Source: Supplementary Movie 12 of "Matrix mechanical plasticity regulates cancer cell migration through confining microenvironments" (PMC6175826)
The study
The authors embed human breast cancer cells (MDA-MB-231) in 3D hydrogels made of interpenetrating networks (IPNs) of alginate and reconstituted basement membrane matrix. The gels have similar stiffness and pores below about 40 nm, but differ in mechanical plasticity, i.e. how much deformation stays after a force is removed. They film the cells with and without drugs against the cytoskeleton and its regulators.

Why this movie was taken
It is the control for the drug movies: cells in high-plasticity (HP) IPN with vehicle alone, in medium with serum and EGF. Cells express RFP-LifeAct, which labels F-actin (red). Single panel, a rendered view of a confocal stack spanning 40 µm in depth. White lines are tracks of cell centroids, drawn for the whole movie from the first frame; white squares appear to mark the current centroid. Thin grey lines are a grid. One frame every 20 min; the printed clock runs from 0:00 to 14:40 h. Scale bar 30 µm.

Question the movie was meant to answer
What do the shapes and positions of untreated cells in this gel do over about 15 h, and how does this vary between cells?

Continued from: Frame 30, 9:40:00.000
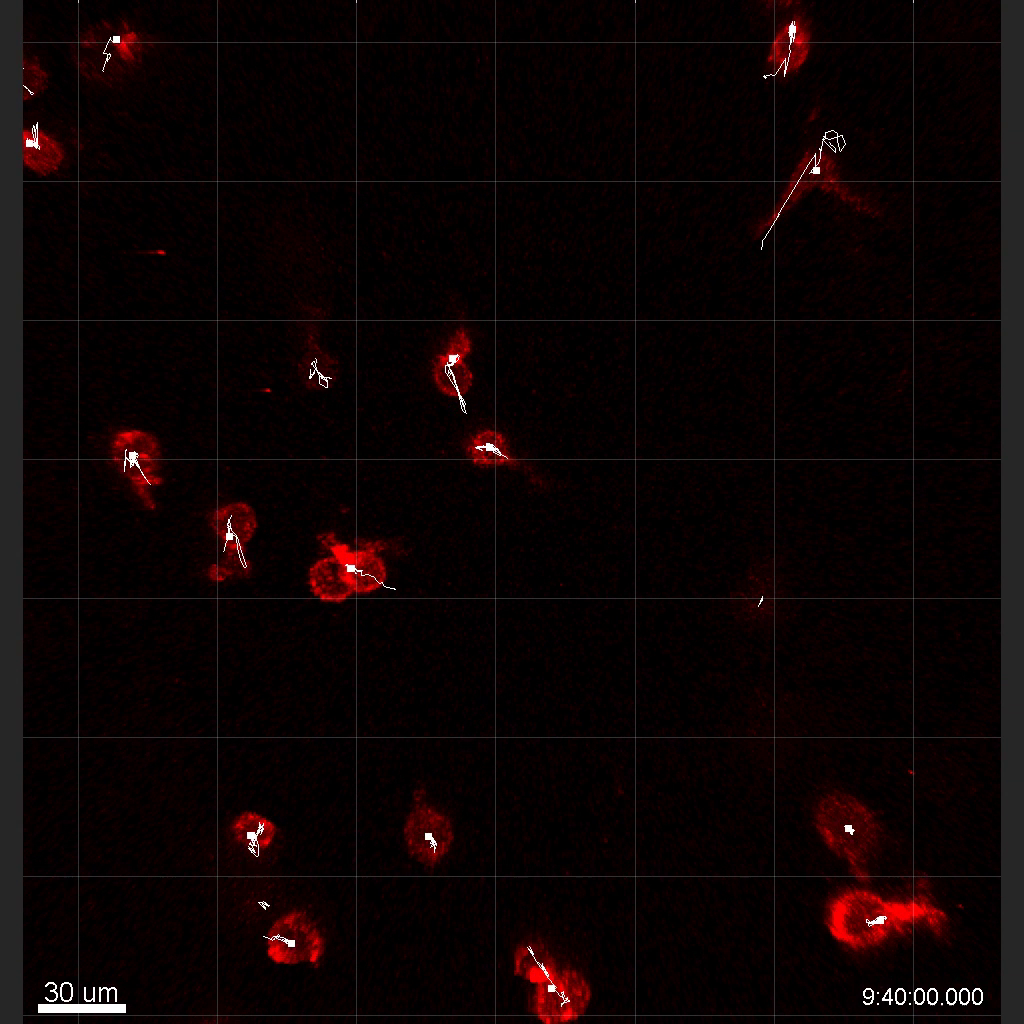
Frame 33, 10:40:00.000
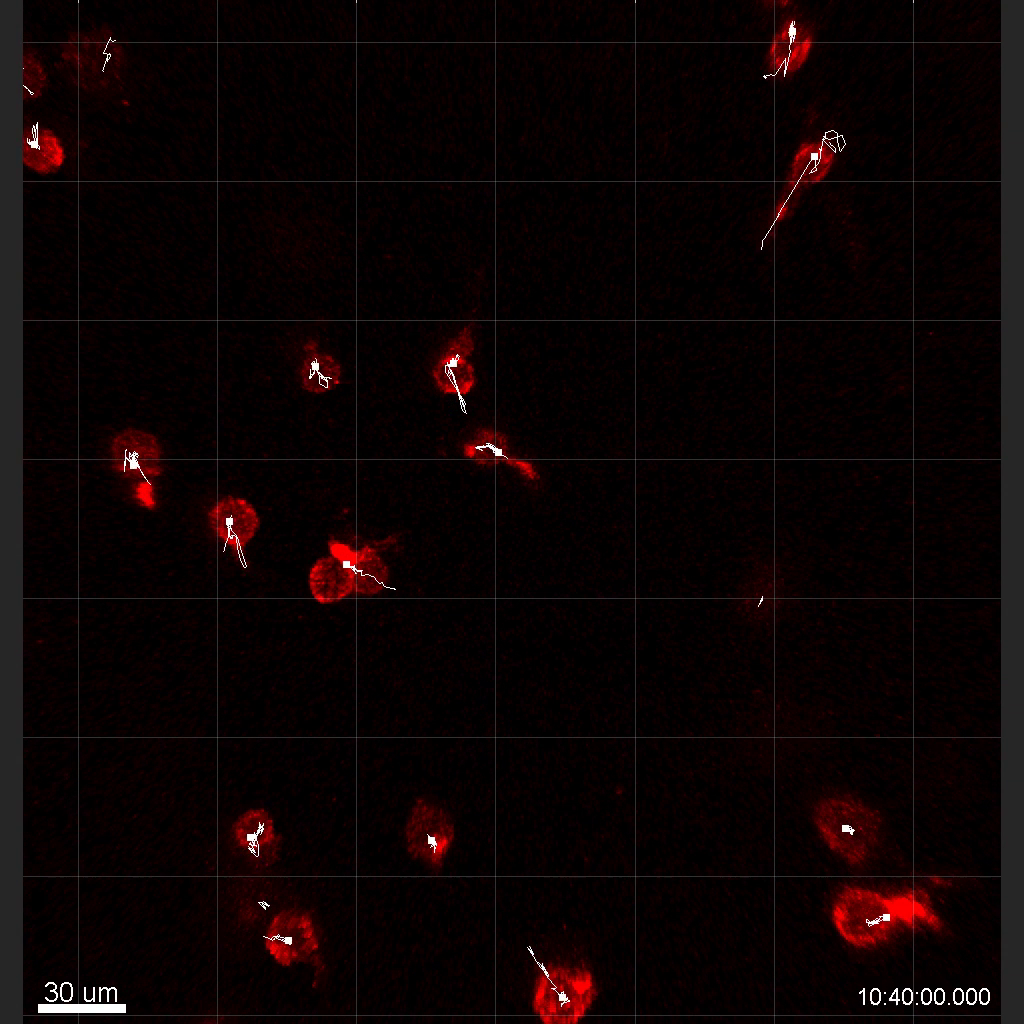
Cells are now redistributing F-actin between competing protrusions, and one is settling on a single direction. The upper-right cell loses its side arm by 10:00. The arm along its future track also draws back by about 10 µm at 10:00, but survives and has regrown to its former reach by 10:40. Its body signal returns near its old site, elongated along that arm. That fits polarity resolving before movement, though no body advance is visible yet.

The far-left cell starts a third condensation on the same side: its arm re-extends by 10:20, then gathers into a dense knob about 15 µm from a dimmer, stationary body by 10:40. Its neighbour's arm tip brightens at 10:00 before the arm withdraws and the body rounds up, so tip condensation probably accompanies retraction there too.

At the bottom edge, the material left where the upper cell had been stretches into a tapered tail at 10:00 and is drawn in by 10:20, leaving one large rounded body with a bright rim about 20 µm from the upper cell's old centre. That completes a body shift, probably by rear retraction.

The lower central cell instead becomes bipolar, with a knob at one end and an actin-rich arm opposite. Pulling from both ends could cancel net movement, but forces are unseen.

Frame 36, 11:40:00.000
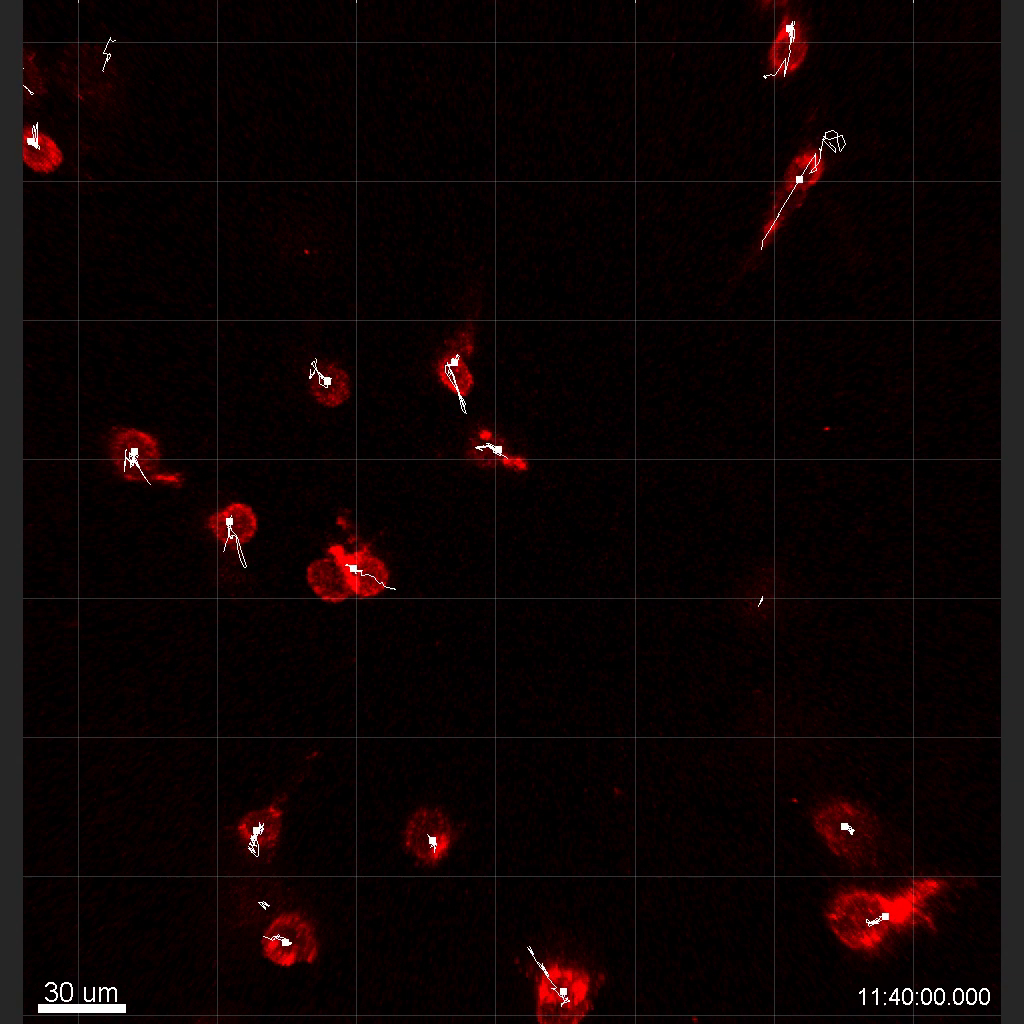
The upper-right cell is stretching along its chosen arm and starting to move into it. The arm stays narrow and actin-rich, and faint signal now reaches past the end of the pre-drawn track. The body narrows and advances about 5 µm; the 9 µm centroid shift, mostly after 11:20, also includes arm growth. This fits a body squeezing into a path made by the protrusion, although the gel and nucleus are unseen.

Other cells redirect actin without travelling. The far-left cell draws its knob back to the body by 11:00, then builds a thin arm in a clearly different direction by 11:40, so its repeated use of one side was not a fixed polarity. The cell above the bottom-left body, round until 11:00, extends a thin process over 30 µm long in 40 min. In the touching pair, the dense knob disperses by 11:20 as the right-hand body's cortical F-actin brightens, then partly re-forms, perhaps through redistribution. The brightest cell reshapes its arm, but its body stays put.

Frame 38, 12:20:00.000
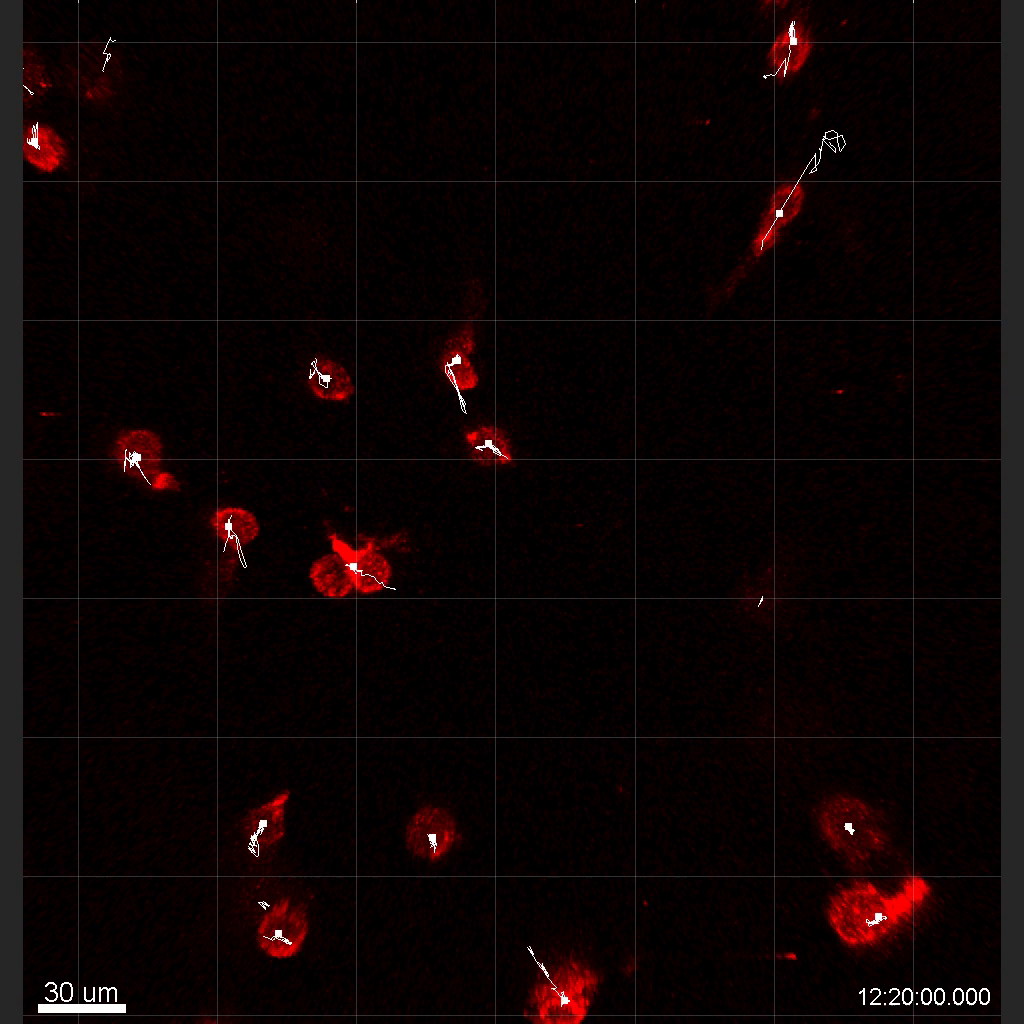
The upper-right cell is now clearly moving its body into the arm it built earlier. The body shifts about 13 µm along that line, mostly by 12:00, then more slowly. The arm still reaches far ahead and F-actin stays strong in the neck just in front of the body, while the rear leaves its old site without a visible tail. This supports a protrusion preparing the route. The slowing could mean a tight spot resisting the nucleus, but neither nucleus nor gel opening is visible.

Most other arms shorten without pulling their bodies along. Between 12:00 and 12:20, the far-left cell's thin arm condenses into a knob beside its body, so the condensation cycle also works in its new direction. The brightest cell's arm thickens to a blunt stub, and the long process of the cell above the bottom-left body becomes a short, actin-rich point. Contraction or disassembly at the tip could each contribute. The bipolar cell withdraws its arm and rounds up, so its 4 µm centroid shift is mostly shape change. The far-left cell's neighbour does the reverse, starting a faint, thin process that reaches about 30 µm from its body centre by 12:20.

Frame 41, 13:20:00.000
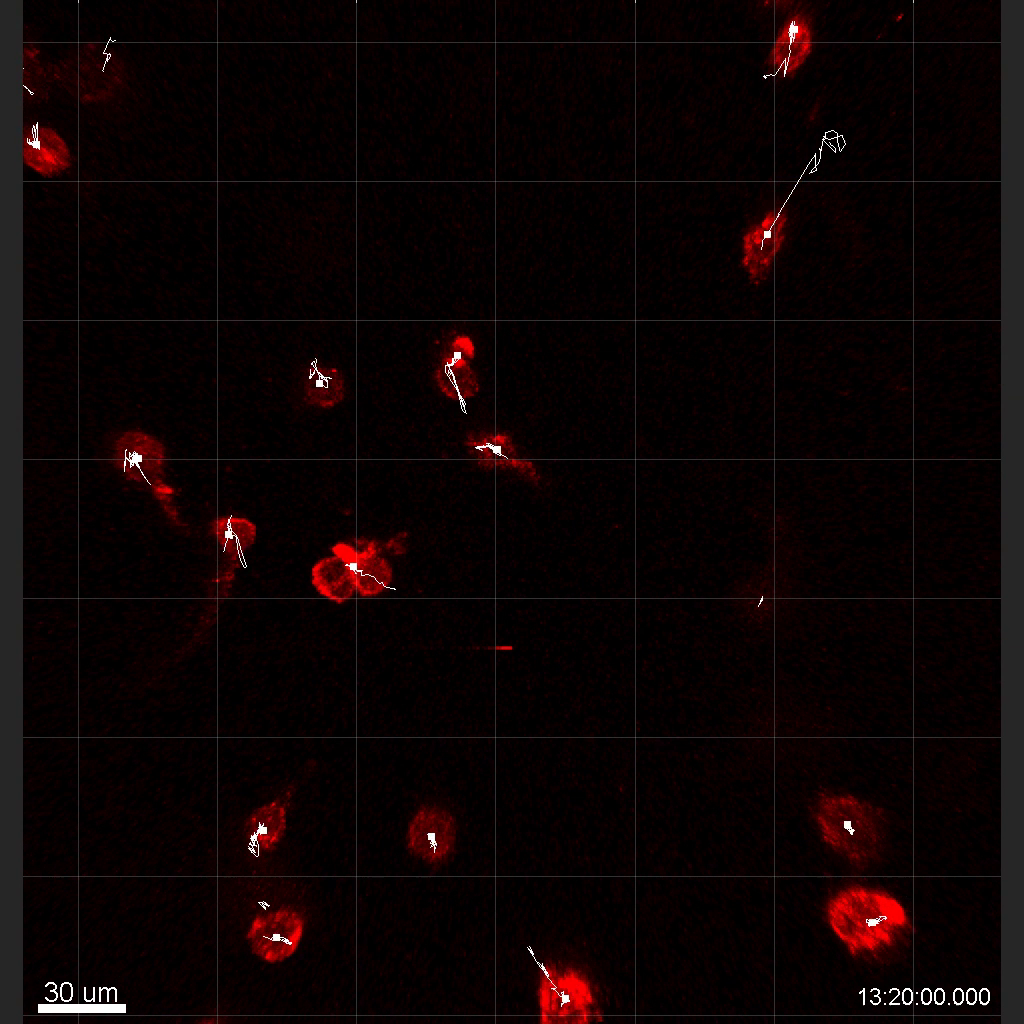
The migrating upper-right cell now moves in a step: its body nearly pauses until 13:00, then its rear jumps forward about 10 µm by 13:20 while its front gains only about 5 µm, so the body shifts about 8 µm and becomes shorter and broader. The faint arm ahead has already gone by 12:40, so the body follows a route it had occupied rather than a currently extended arm. F-actin becomes patchy, with a bright spot near the rear. A stall followed by release of the rear fits a nucleus clearing a narrow opening with myosin squeezing from behind, as proposed for MDA-MB-231 cells in narrow hydrogel channels (PMC11338266), or simply a rear adhesion letting go; neither nucleus nor myosin is visible.

The other cells repeat protrusion cycles. The far-left cell re-extends from its knob to nearly 30 µm, turning back toward the direction of its earlier arms, and its lower-right neighbour sends out a thin process over 40 µm long, mostly after 12:40, with its body barely following. The brightest cell's stub narrows to a pointed arm at 13:00, then collapses into a dense cap by 13:20. The upper central cell likewise condenses its arm into a knob, while its lower neighbour re-elongates in place.

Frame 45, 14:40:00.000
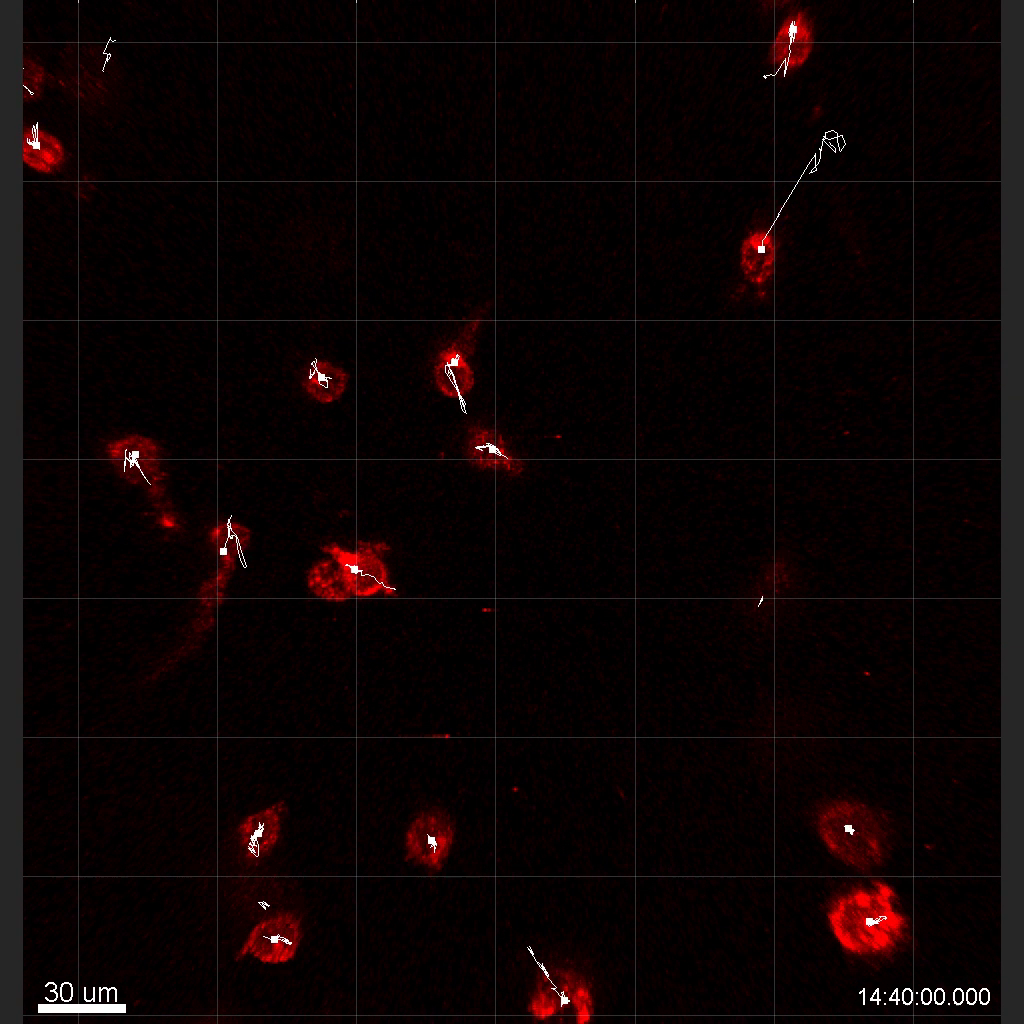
The travelling upper-right cell ends with slow consolidation. Its centroid moves only about 5 µm, mostly after 14:20, and its rear draws in more than its front advances, leaving a compact oval with a cortical rim and faint F-actin ahead. Rear contraction would fit, though myosin is unseen.

F-actin knobs now look reversible: an arm reaching nearly 30 µm from the upper central cell's body centre leaves its knobbed pole by 14:00, while the knob is still dense; the knob then shrinks by 14:40. A knob can therefore precede regrowth rather than only end a retraction, perhaps by recycling actin locally. The far-left cell's arm persists, with F-actin condensing at its tip by 14:40. Its neighbour's process reaches about 60 µm by 14:00, then brightens nearer the body; the 6 µm centroid shift mainly reflects that signal. The brightest cell disperses its cap around a round, stationary cortex.

Across nearly 15 h, protrusion is common, but only this upper-right traveller clearly ends over 40 µm from its start, and only a few others shift their bodies by 10–20 µm, so the limiting step is probably bringing the body through.

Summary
MDA-MB-231 cells in this plastic gel constantly rebuild F-actin protrusions, but rarely bring their bodies far. From 0 to 3:40, arms extended, condensed and withdrew, mostly around stationary bodies; one round cell below the central pair crept about 10 µm until it met a neighbour. By 4:40 one upper-right body had advanced about 15 µm, and between 8:20 and 10:20 the upper cell of the bottom pair vacated its site, apparently shifting about 20 µm. Between 5:20 and 12:20 the far-left cell repeatedly extended arms and gathered their F-actin into knobs, and the brightest cell, lower right, repeatedly rebuilt arms on one side.

The second upper-right cell completed the longest migration. A thin arm appeared along its future route at about 7:20–7:40, more than three hours before the body moved in; a side arm was lost by 10:00. The cell elongated into the remaining arm by 11:40, moved its body about 13 µm by 12:20, paused, released its rear by 13:20, then became compact by 14:40. Its final front lies within the stretch the arm had reached. This fits a protrusion preparing a path that the body later enters. From other work, cancer-cell protrusions can permanently deform such gels (PMC9523704); myosin pulling and lasting gel deformation are plausible here, but neither is visible.

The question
Partly answered. Shape change is common: most cells alternate between round, armed and capped forms. Position varies more. The large round cell and the brightest cell barely move (compare 0:00 and 14:40), the upper-right traveller ends about 43 µm away, mostly after 11:20, and its upper neighbour ends roughly 15 µm away (0:00, 4:40). Arm length does not predict travel: the process near the far-left cell reached about 60 µm at 14:00 while its body stayed near its site. Nor does every moving body follow a conspicuous arm, as the cell below the central pair shows.

The variation is clear, but its frequency is not: few cells are visible, some leave the field or imaging depth, and several centroid shifts reflect arms or merged neighbours, notably in the central and bottom pairs.

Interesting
First, the far-left cell's F-actin condensed into knobs around 5:40, 9:00, 10:40 and 12:20, in directions up to about 40° apart, and an upper-right cell did the same at 5:40. This could be a recurrent actomyosin contraction cycle. In the study's blebbistatin movie the F-actin pattern changes more slowly (1 h correlation about 0.72, against 0.50 here) and one bright cell holds the same arm for about 15 h, which fits a myosin role, although these are single movies of different cells. Any regular period is uncertain. Imaging myosin II with F-actin at one-minute intervals, then using light to activate or inhibit RhoA in one arm, would test it.

Second, cells often regrow arms on the same side, but not always along the same line. The brightest cell's arm at 3:40 retraced its 0:00 direction, had swung about 50° away by 8:20, and by 11:40 was back within about 10°. A single softened channel does not explain the swing; the cell may retain polarity, or keep several channels. I am fairly sure of the reuse, unsure of the cause. Fluorescent matrix or beads, with artificial channels placed on other sides, could separate these.

Third, the traveller paused and then stepped forward between 12:20 and 13:20, after its faint leading arm had gone. The rear jumped about 10 µm while the front gained about 5 µm. This may be a nucleus clearing a narrow opening, or a rear adhesion releasing. Confidence is low, from one cell. Labelling nucleus, adhesions and gel, and altering lamin A/C, would test it.

